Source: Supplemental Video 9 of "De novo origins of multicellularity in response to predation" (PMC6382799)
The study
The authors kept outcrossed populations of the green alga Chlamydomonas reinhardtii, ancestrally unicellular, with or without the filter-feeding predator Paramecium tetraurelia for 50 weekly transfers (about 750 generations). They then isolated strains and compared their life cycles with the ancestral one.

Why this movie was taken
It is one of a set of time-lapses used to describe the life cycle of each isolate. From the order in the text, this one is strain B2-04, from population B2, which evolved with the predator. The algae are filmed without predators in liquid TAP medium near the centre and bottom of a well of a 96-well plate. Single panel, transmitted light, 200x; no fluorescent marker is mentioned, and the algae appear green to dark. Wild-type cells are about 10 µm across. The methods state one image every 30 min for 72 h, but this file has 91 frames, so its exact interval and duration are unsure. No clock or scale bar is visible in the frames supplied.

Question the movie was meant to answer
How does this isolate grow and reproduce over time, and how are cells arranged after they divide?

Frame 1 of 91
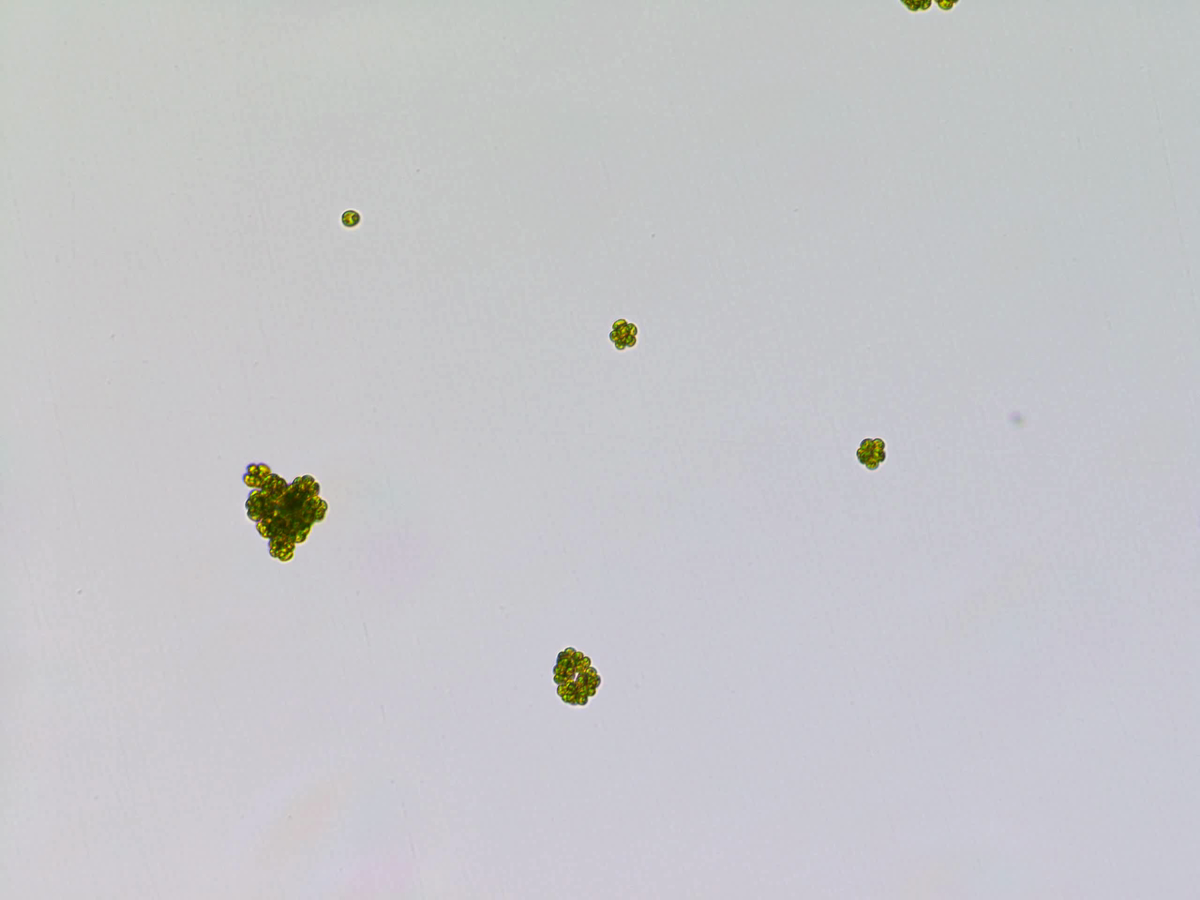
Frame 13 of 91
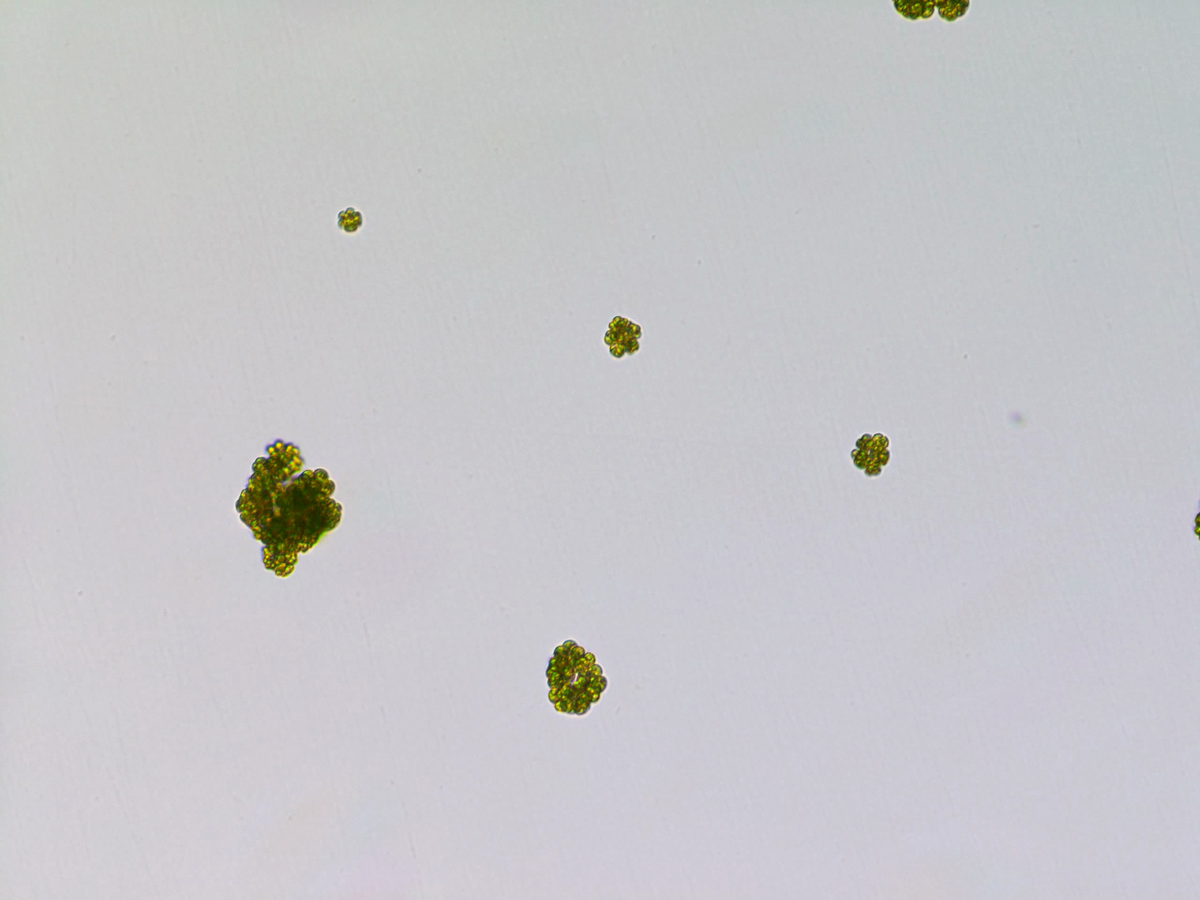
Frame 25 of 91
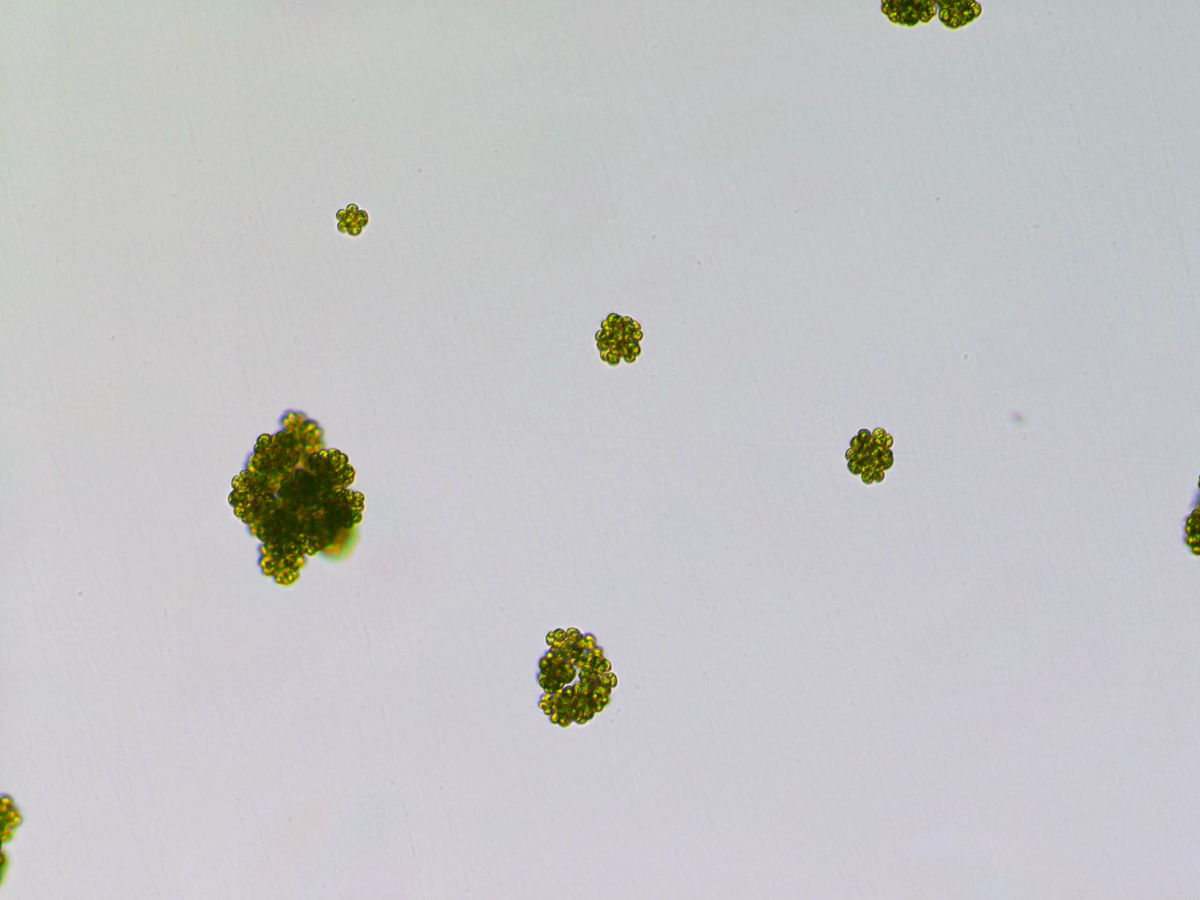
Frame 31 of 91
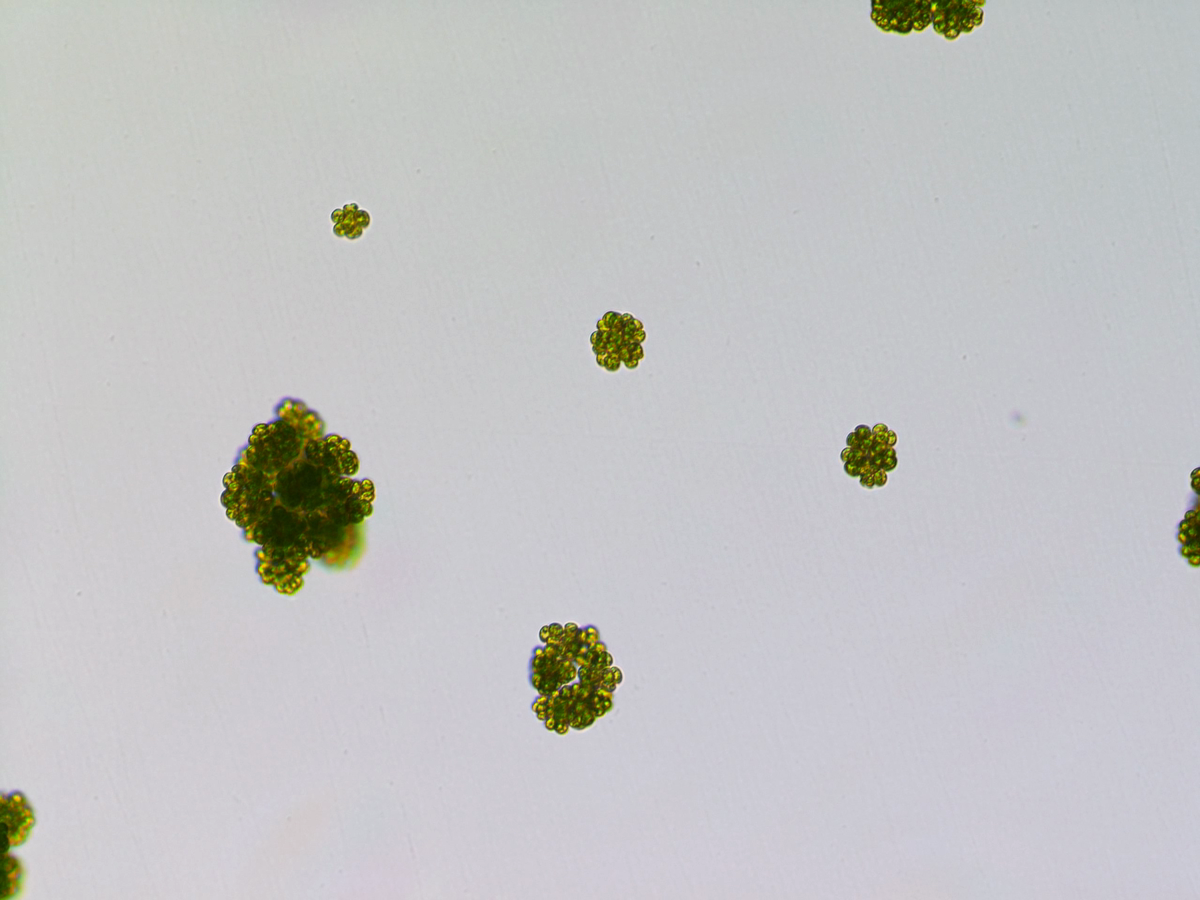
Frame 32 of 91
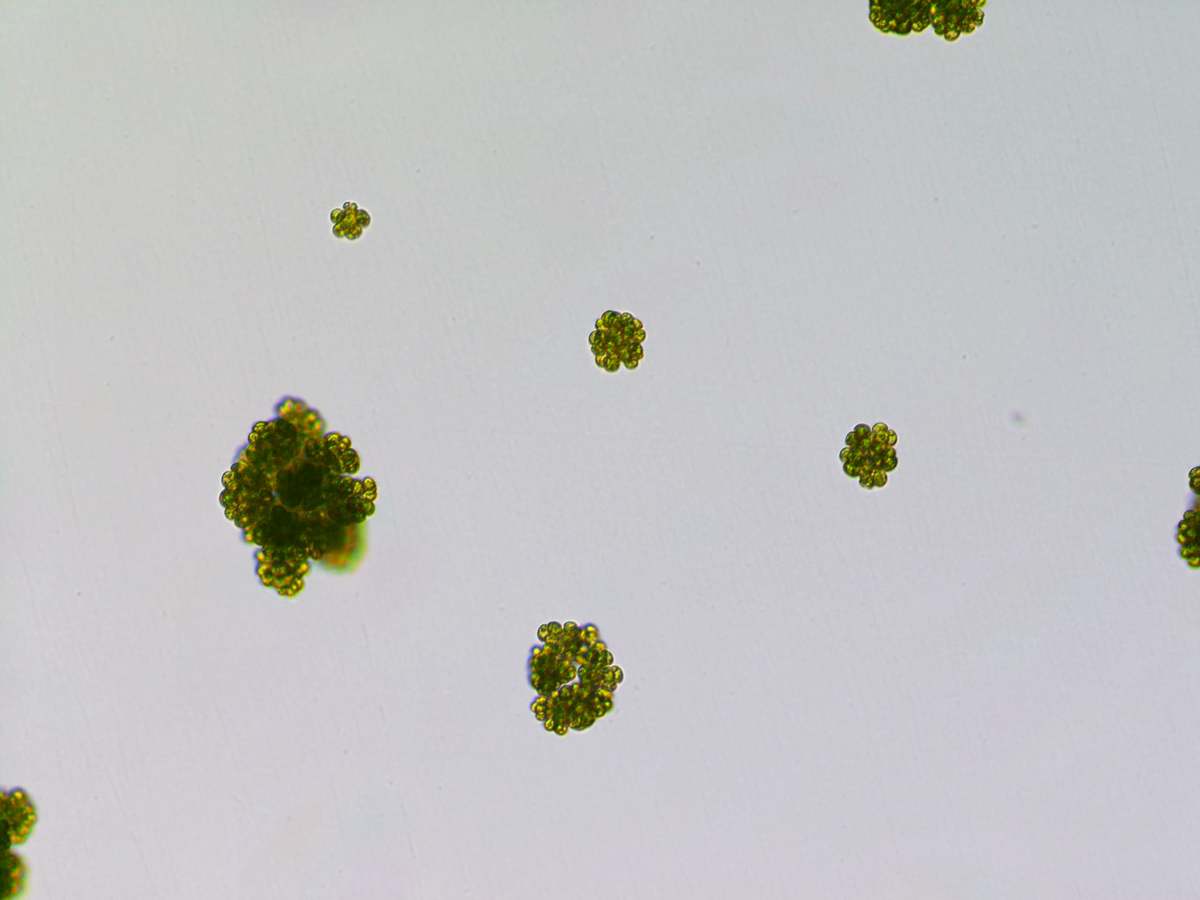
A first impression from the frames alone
One isolated cell builds a multi-packet cluster through three retained rounds of division, without predator and without recruiting neighbours. Seen: the lone cell cleaves at about frames 3-7 into a rosette of about six visible lobes. It divides again at about 30-38 and from about 57, and by 91 is a lobed group with a central gap. Nothing joins it and nothing visibly leaves. Established: wild-type daughters normally digest the mother wall and separate. Inference: grouping in this isolate is clonal, persists without the predator, and is repeated by every descendant generation visible.

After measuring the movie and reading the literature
One algal cell grows into an unbroken cluster
In this movie, one single cell of an alga that evolved alongside a predator divides repeatedly with no predator present and its daughters stay attached, which the source paper already reports for this strain.

What this file cannot show comes first: there is no label, wall marker, depth or ancestor in the same well, so clonality is judged by eye and gap, and the nature of the bond is not tested.

Within that limit the finding is real. Of B2-04 units starting as one cell, 1 of 1 stays together to the end. It is a round body at frame 1, cleaves at 3-7 into a rosette, and its lobes begin splitting at about 29-31, mostly finished by 34-38. A third episode starts near 56-60, but its end cannot be read. Each visible episode may hold several mitoses, so 'three rounds' undercounts them. Projected area rises 33.4-fold with no fall in 90 steps, and no other segmented object comes within 51 px. The one odd step, at 62-63, is existing lobes tilting, which opens the central gap.

Two rosettes nearby also stay whole, growing 28- and 36-fold; one shows a single 0.7% dip as a gap opens between lobes. In the predator-free line K1-01, 6 of 6 starting units are gone by frame 37. That control also warns against over-reading: its units too stay together for a time while they divide, so only persistence through later divisions sets B2-04 apart. Persistent clusters also appear in the sister strains B2-11 and B2-03, but not from a single cell that I could follow.

Some results go against the wider wording. Few-celled packets appear beside the largest cluster from frame 36, and some then lie against or under it; whether they were shed there was not seen. The two largest clusters in view join in projection at frame 78. So 'without recruiting neighbours' is shown for this founder only, and 'every descendant generation' is not checkable late on. Tiny motes multiply late, but also in the K1-01 well, and after retention has begun.

The source paper already draws the conclusion from this movie: B2-04 clusters are direct descendants in the maternal wall and development is 'strictly clonal', stable for years without predators. Fig 2D draws the cycle, Fig 3 shows small median clusters in mixed tubes, and Fig 4 includes single-celled B2-04 propagules. PMC5790280, which cites that work, says single-celled propagules obligately become colonies without a predator. Nothing beyond the description of one founder is new. I score it low.

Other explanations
1. Aggregation builds this cluster (about 2%). Against: gap at least 51 px, no small algal object within 60 px, no jump above 10%. For, in the strain generally: packets and clusters do come into contact in this field. A cell landing between frames is not strictly excluded.
2. Ordinary multiple fission filmed before release (about 2%). For: K1-01 units also stay together while growing and dividing, some until about frame 30-36, so the first rosette alone proves nothing. Against: the founder persists to 91, through two more fission episodes.
3. Plastic palmelloid response to medium, well or late motes (1-3% as main cause here). For: no ancestor was filmed in this well. Against: motes rise from about 3 to 261 per 100,000 background px only after about frame 55-65 and also rise in the K1-01 well, whose algae disperse. A formerly plastic programme made constitutive is raised by the authors and remains open.
4. Imaging artefact (under 1%). Against: smooth area and steady position, apart from the 62-63 tilt.
5. Daughters lost unseen, below or above focus. Not excluded in 2D; none is seen.

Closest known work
Nearest: PMC6382799 (opened; the source), same strain, same movie, same conclusion; it does not follow this founder.
PMC5790280 (opened): cites the source study for 'unicellular propagules obligately develop into multicellular colonies after their release ... even in the absence of a predator'. Same finding in words. Differs: describes motile unicellular propagules and a 16-cell burst size, whereas the source says none were motile and this founder shows no burst.
PMC8270964 (opened passages): C. reinhardtii lines under rotifer predation form heritable groups because daughters fail to separate; other predator and lines.
PMC6124120 (opened passages): genetics of clusters evolved by settling selection; other selection.
PMC11638089 (search listing only): title links metalloproteinases to hatching; mechanism not tested here.
Left as new: only the frame-by-frame description of one founder.

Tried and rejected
A first version of the five-object tracking returned nothing and was rerun in faster form. Area tracking failed on two B2-03 units where clusters touch (ratios 0.731/1.385 in one, 0.012/106 in the other), so these are not counted. My earlier statement that the largest cluster sheds packets is weakened: packets appear beside it from frame 36, but their departure was not seen and they may have come from an out-of-focus part or from above. Late motes as a cause of clustering: rejected. Central gap as a division product: rejected. Cell counts and hours per division were not attempted because lobes overlap and the interval is unsure.

